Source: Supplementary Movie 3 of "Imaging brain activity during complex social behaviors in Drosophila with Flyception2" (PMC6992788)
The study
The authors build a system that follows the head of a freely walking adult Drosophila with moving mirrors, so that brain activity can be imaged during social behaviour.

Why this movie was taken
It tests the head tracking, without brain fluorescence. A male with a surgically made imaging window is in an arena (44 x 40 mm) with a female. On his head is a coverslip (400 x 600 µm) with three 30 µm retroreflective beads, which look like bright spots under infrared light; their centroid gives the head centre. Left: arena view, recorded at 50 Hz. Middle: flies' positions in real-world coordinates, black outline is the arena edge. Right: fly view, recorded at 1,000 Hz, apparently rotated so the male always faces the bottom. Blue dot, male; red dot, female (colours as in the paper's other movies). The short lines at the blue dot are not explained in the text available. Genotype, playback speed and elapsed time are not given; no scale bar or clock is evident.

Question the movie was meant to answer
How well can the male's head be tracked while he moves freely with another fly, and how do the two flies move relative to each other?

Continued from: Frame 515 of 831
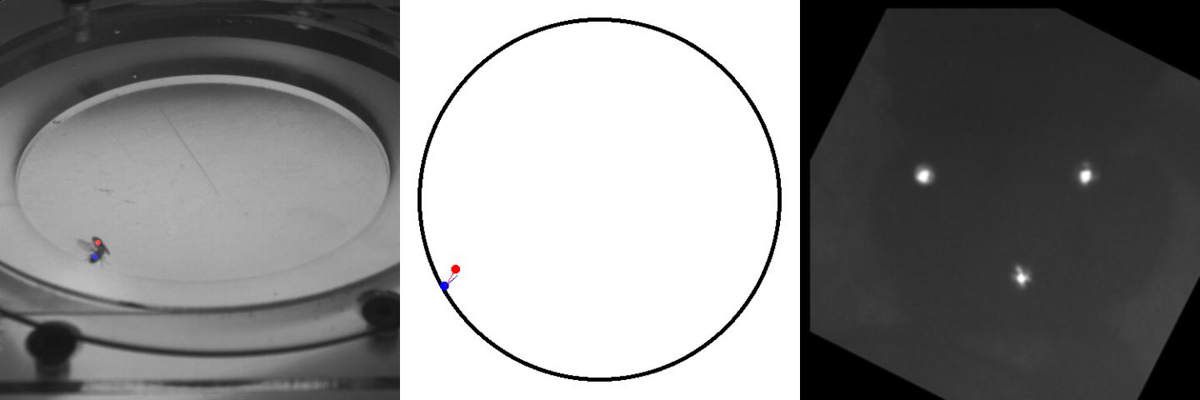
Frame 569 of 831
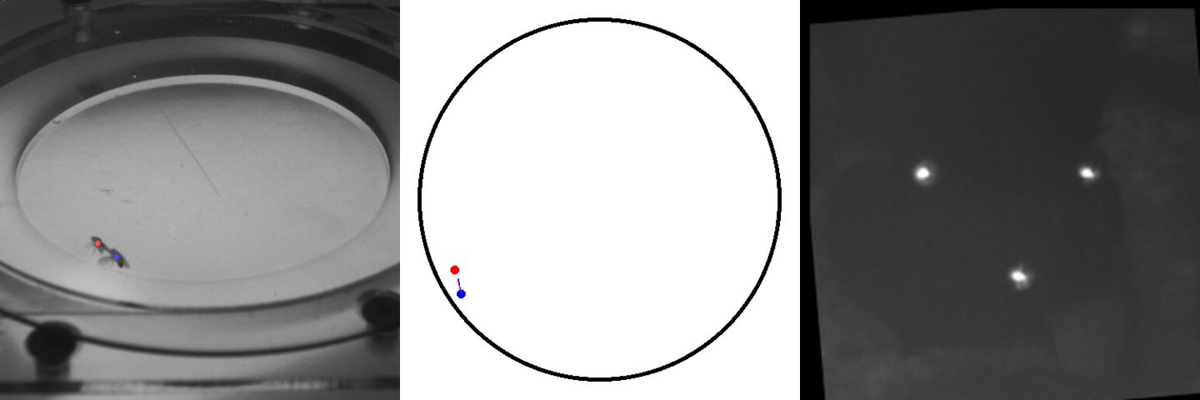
The male completes his route around the nearly stationary female, arriving behind her with his head at her wing tips and facing along her body. He first backs up a little under 1 mm, the way he had come, and his heading swings back by about 15–20°. He then resumes the same circling direction along the wall, sidestepping about 2.5 mm and turning nearly 80°, while the gap widens from under 2 mm to about 2.8 mm. The plotted positions are unreliable where the bodies overlap.

His heading lags her bearing by 20–40° through most of the sweep, then catches up at the end. That is what visual feedback with some delay would produce, probably through LC10a: sidestepping keeps creating an error that turning removes. Because she stays put, the sweep reflects his own repositioning. It takes him from her head to her rear, where males lick and attempt copulation in other work, though neither is seen.

His left wing is still extended at the end. It now points toward the wall, so he has kept the same wing out while his body swung around rather than choosing the side with open space. In other work, receptive females slow down during courtship, but her stillness alone does not establish receptivity.

The beads keep their spacing, so tracking survives this large rotation.

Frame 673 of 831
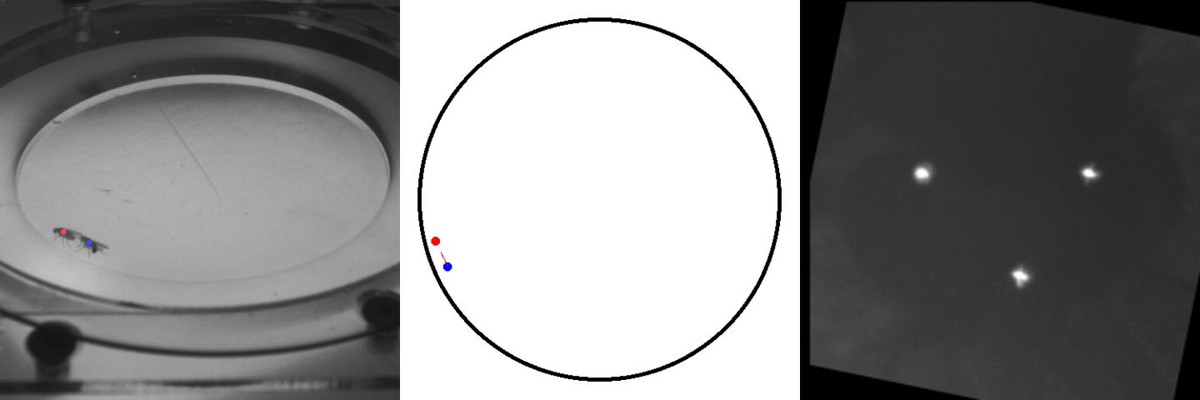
The female starts walking again, and the male shifts from circling her to following directly behind, displaying in bouts. She moves nearly 4 mm along the wall in stages, the last the fastest, and he covers a similar distance, keeping body centres about 2.2 to 3.3 mm apart with his head at or near her wing tips. He first folds the left wing. The right wing, on the side away from the wall, then extends in two separate bouts and is folded at the end, so he switches sides only after folding. As the first of these bouts ends, both wings are briefly spread. Repeated extensions fit song circuits being gated on and off while arousal persists; sound is not resolved.

His heading drifts about 25° off, leaving her roughly 20° to his left during the second bout, so the wing used is not the one nearer her. As she walks on, he turns nearly 30° back onto her while stepping forward, as visual pursuit, perhaps through LC10a, would produce; in other work P1 neurons raise the gain of LC10a responses (PMC12632825). Her leaving argues against reading her earlier stillness as acceptance.

During the second bout the front bead disappears and returns several times. His head is then up against her rear, so her wings or a leg probably cover it; the authors' caption describes tracking maintained through occlusion of a bead. The other two beads stay bright and the head is not lost.

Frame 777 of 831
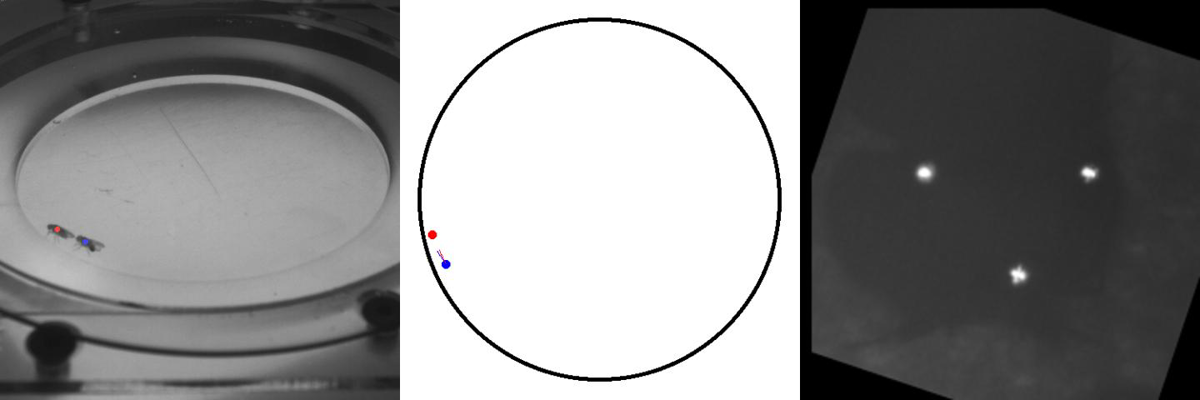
The courting pair settles into a pause: the female takes a last short walk and stops, and the male re-aims but barely follows. She moves under 1 mm along the wall early in the interval. He steps about half that and turns roughly 9°, then both stand almost still, with body centres about 3.6 mm apart. She remains within about 10° of his front, while his heading drifts back only a degree or two. No wing extension is evident.

Staying oriented toward her suggests that his interest outlasts the song bouts, perhaps through P1-triggered persistent activity, although mere standing would look similar. Her stillness gives motion-sensitive visual pathways such as LC10a little to act on, and a target near his midline leaves little steering error to correct. He stands directly behind her with his head just short of her wing tips, so he is still within foreleg reach, although no contact is evident.

All three beads stay bright and nearly unchanged in shape while he stands, consistent with head or body movement having caused many earlier distortions.

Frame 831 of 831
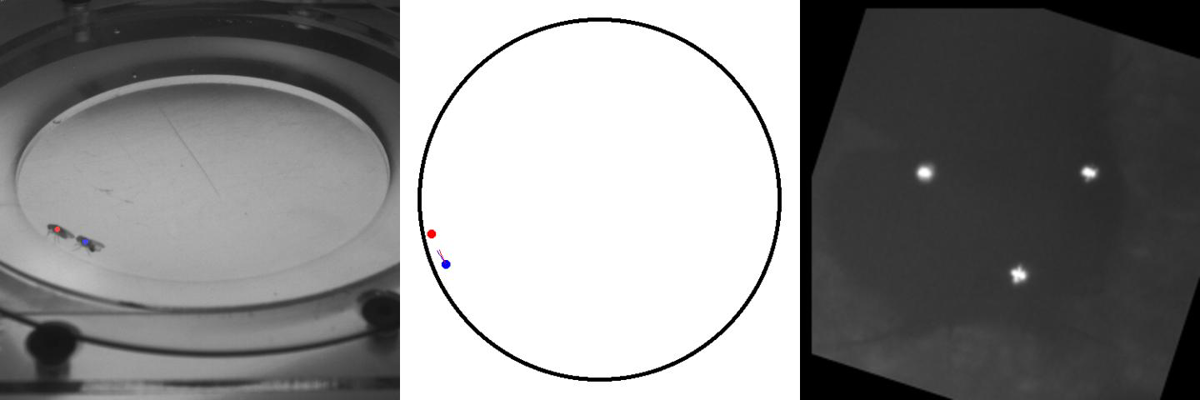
The pair stays paused to the end of the movie: the male stands about 3.5 mm from the female with his heading within about 10° of her, and she shifts by no more than a fraction of a millimetre. He neither steps nor turns measurably, and no wing extension is evident.

This standstill does not show that his courtship drive has ended. He paused earlier and then resumed his approach after she pivoted, so he may again be aroused but waiting for her to move, with P1-triggered persistent activity probably bridging the gap. Loss of interest with simple standing would look the same, and the movie ends before her next move could separate them.

The beads hold their positions and shapes throughout. That steadiness is the easy case; the stronger evidence for head tracking remains the earlier turns, circling and wing extensions, when the head stayed in view despite brief bead dimming.

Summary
The system is a male fly using the female's position and movement, probably through vision, to steer his walking while his courtship state gates wing display. Near the wall, about 8 mm from her, he turned toward her, walked up from behind and touched her rear (frames 1–41). She jumped at once, wings spread, landing about 4 mm away; he paused (43–191), then resumed after she pivoted (193–201). He reached toward her with his forelegs, probably tapping, and closed to about 2.5 mm between body centres (205–221). She turned her head to his, and courtship became evident as he extended his left wing in front of her (237–289). After a head-to-head pause he extended the left wing again and carried it around her wall-facing side, from her head to her rear, with one short backstep (433–579). She walked away; he followed directly behind, extending the right wing in two bouts (597–671). Both then stood about 3.6 mm apart, with him still facing her (691–831).

Other work suggests LC10a supports the steering, with P1 raising its gain (PMC12632825), and pIP10 the song command (PMC11452343). None was recorded here. Song sound was not resolved, and licking and mounting were not seen. The authors' caption reports contacts; the clearest here are the touch before her jump and the head-to-head overlap.

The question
Partly answered. The male's head stays in view in every frame examined, through fast turns (9–25, 201–221), wing extension with circling (433–579) and contact. Tracking survives loss of the front bead, both beneath something passing over it (413–417, 653–669) and during head tilts that make the coverslip glint (361, 431, 489). The caption puts a bead occlusion at 26 s, which fits the later episode if the file plays at about 25 frames per second.

The fly view appears re-centred on the beads after recording, so their steadiness alone says little. The shifting edges of the camera frame say more: where they can be fitted, in just over half the frames examined, the head centre usually lies within about 10 µm of its resting place in the camera frame, with excursions of several tens of micrometres, up to about 65 µm, during fast turns. This uses the coverslip as the scale. Latency and losses between displayed frames remain unquantified.

The relative movements are clear at millimetre scale. Plotted positions mark body centres, not heads, and become unreliable when bodies overlap (about 489–555).

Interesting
First, her two movements have opposite outcomes for him: after her jump he stands still, but after her small pivot he restarts (43–201). A large sudden displacement may break pursuit while a small nearby motion releases it. Confidence is low, from one event each; moving a dummy female by jumps or pivots at random times, with LC10a silenced in some males, would test it.

Second, he sings at her head before moving to her rear (237–569). In other work males display mainly near the anterior half of a stationary female and tap near the posterior half (PMC13042310). The left wing stays out through roughly 200° of turning, while she passes from his left to his right and back, and it ends on the wall side. The right wing is used only after the left has folded. Wing choice therefore looks held within a bout rather than set by her bearing or by open space. Confidence is moderate; high-speed video of many bouts would test it.

Third, his sidestepping and turning come apart while circling, with heading lagging 20–40° before catching up (515–569). Separate leg commands with delayed visual correction could explain this. Confidence is moderate for the lag, low for the mechanism; measure lag in darkness and during descending-neuron silencing.

